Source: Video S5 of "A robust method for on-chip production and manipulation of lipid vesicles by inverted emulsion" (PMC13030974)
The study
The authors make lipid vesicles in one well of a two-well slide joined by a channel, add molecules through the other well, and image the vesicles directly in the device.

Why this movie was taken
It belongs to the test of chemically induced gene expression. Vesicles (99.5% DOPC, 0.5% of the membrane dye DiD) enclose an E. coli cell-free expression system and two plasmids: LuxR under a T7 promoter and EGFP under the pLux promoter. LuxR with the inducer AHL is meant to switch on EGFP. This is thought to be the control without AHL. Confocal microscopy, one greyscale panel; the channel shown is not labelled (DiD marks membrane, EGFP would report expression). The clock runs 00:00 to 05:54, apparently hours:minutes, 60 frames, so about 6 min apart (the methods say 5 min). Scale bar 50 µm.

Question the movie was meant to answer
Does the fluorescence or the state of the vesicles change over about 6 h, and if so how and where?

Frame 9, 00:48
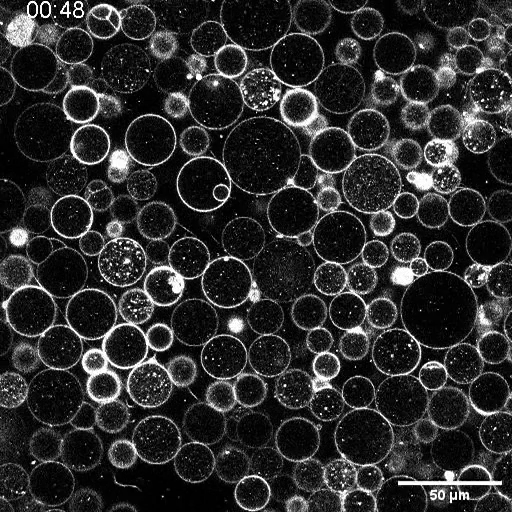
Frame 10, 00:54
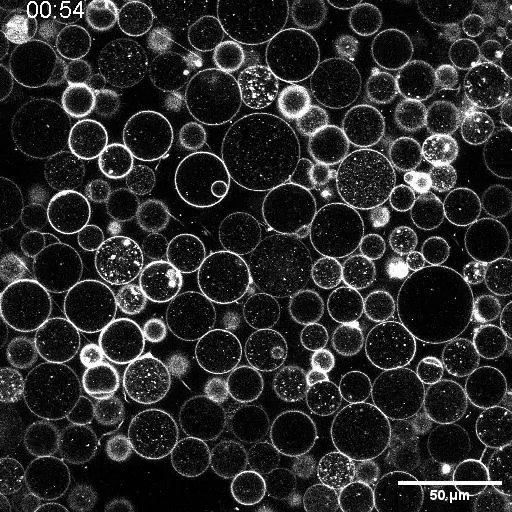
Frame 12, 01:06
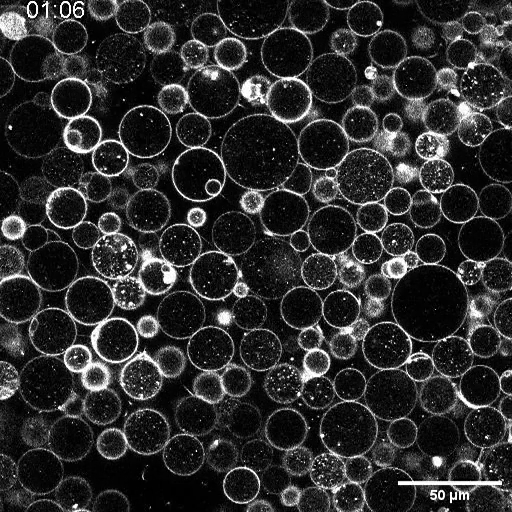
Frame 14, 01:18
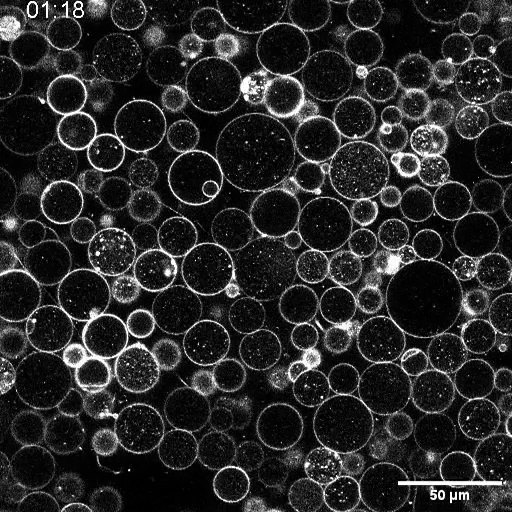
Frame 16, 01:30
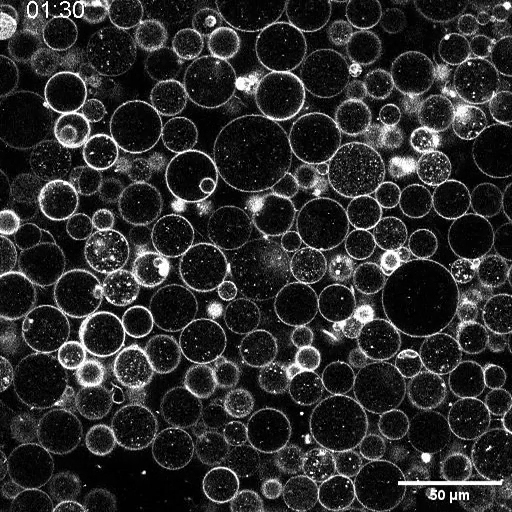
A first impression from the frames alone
A keyhole-shaped vesicle loses its satellite compartment and ends as a plain round ring. Seen: from 00:48 to about 02:30 a small satellite, often with its own dark lumen, sits on the upper-left side of this bright vesicle in most sections. From about 02:42 to 03:42 it shows mainly as a small tip or cap, and at 04:00 as a bright crescent along one side. From 04:12 to 05:54 the main vesicle has no satellite in any displayed section, across several optical heights. My earlier notes missed this. Inference: the satellite was resorbed, fused with its parent, spread over it as an extra membrane layer, or detached. It is the best candidate here for lasting membrane remodelling that outlasts the focus cycle. A satellite rolling above or below the parent is the main alternative.

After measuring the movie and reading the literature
Vesicle's side bubble probably just left the focus
A small bubble on the side of one lipid vesicle seems to vanish after about four hours, but it is back in one frame after it was reported gone, and all later frames cut the vesicle near its middle or through its opposite half, so this single case is more likely a focusing effect than a lasting membrane change, although real loss is not excluded.

The test that would settle this, a z-stack covering the satellite's side of the vesicle after 04:24, cannot be run on this file. What follows concerns one vesicle.

The object is real. A bright vesicle about 12 µm across carries a 4 µm side compartment, often with its own dark lumen, from 00:48. The reported ending is wrong in part. At 03:18 the keyhole is complete; at 04:00 the "crescent" still has a dark interior. The compartment is missing at 04:12 and 04:18 but back at 04:24, a frame the first reader was not shown (upper-left signal 25, 30, 125). Missing in a section is therefore not the same as lost. From 04:30 it is not clearly seen in 15 of 15 frames.

Those late frames cut the vesicle differently. The movie alternates between optical heights. Early on, sections run between the equator and the cap on the satellite's side: the satellite is sharp while the parent is a blurred cap. Later the relation of parent radius to focus has the opposite sign: rho -0.84, then +0.70, then +0.53. A second proxy from eight other vesicles agrees early and in the middle but is not significant late; once the slow time trend is removed, both proxies give 0.85-0.87 (p = 0.0002, n = 15). Late sections thus lie at the equator or on the far side from the satellite. Before that, the satellite was visible in 13 of 13 frames with neighbour radius at least 10.6 px, and 0 of 15 late frames reach that value.

Several counts go the other way. At matched field-wide focus the satellite is visible in 7 of 8 frames before 04:30 and 0 of 5 after. At smaller neighbour radii it is visible in 5 of 5 frames up to 04:00, 0 of 3 from 04:06 to 04:24 and 0 of 7 later. None of 6 late near-equatorial sections shows it. Focus cycling alone cannot explain this; the vesicle itself must have moved or rolled. The falling late radius and the shift of the adjoining pair at 04:18-04:30 fit that, but rolling is inferred.

I hold about 62% for an attached satellite out of section, and 35% for fusion, detachment or spreading together. No radius or rim gain was found, but that test is weak. No free satellite was recognised nearby.

The three other movies opened are single-vesicle crops and cannot test it. In the passages and figures checked, the paper does not mention it; Figure S1C merely shows vesicles with touching satellites before and after 6 h. Bud readsorption is already recorded under light (PMC6096984). Lasting remodelling is not supported.

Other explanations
Resorption or fusion into the parent between 04:24 and 04:30: about 18%. For: absent in 15 of 15 later sections, including 6 near-equatorial. Against: size and lumen persist to 04:00; no radius or rim-brightness gain (weak test, about +5% radius expected); no frame shows fusion.

Detachment: about 14%. For: neighbours shifted at the same time. Against: no free 4 µm vesicle recognised in the enlarged neighbourhood in frames 46-60, but only single planes were searched.

Spreading as an extra layer: about 3%. Against: rim does not brighten.

Display, bleaching or saturation: about 3%. Field mean falls slowly from 48 to 37 and saturation from 2.0% to 0.4%, which cannot remove and restore a satellite.

Whether the satellite is a bud, a separate adhering vesicle or a lipid/oil pocket is untested; FRAP or a second channel would be needed.

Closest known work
PMC6096984 (opened by passages) is nearest: a bud on a giant vesicle forms under UV and is readsorbed under blue light, ending quasi-spherical. Same: budded then round shape. Differs: controlled trigger and readsorption actually recorded; here neither. Left as new: nothing established.
PMC9224789 (opened by passages): review of vesicle shape change; budded daughters remain joined by a neck, and some photoswitchable vesicles bud reversibly. Same class, different system.
PMC13014223 (not opened; abstract opening only): partially dewetted liposomes with budding angles during solvent removal; relevant only if the satellite is residual solvent, which is untested.

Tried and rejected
First outer-annulus index: contaminated by the vesicle above and the speckled pair; replaced by separate sectors. Whole-field height drift: not supported, since tracked vesicles changed size in mixed ways and field-matched frames still differ (7 of 8 versus 0 of 5), so only movement of this cluster relative to the plane is claimed. Satellite signal versus the eight-vesicle proxy in frames 25-45 was weak (rho 0.37, p = 0.10), and late signal versus neighbour radius showed none (rho 0.01). Raw late correlation with the second proxy was not significant before time was removed (p = 0.21-0.22). In frames 9-24 satellite signal did not follow focus (rho 0.06 and 0.03). Absorption by radius or rim brightness is too weak a test with 8-bit clipped data.

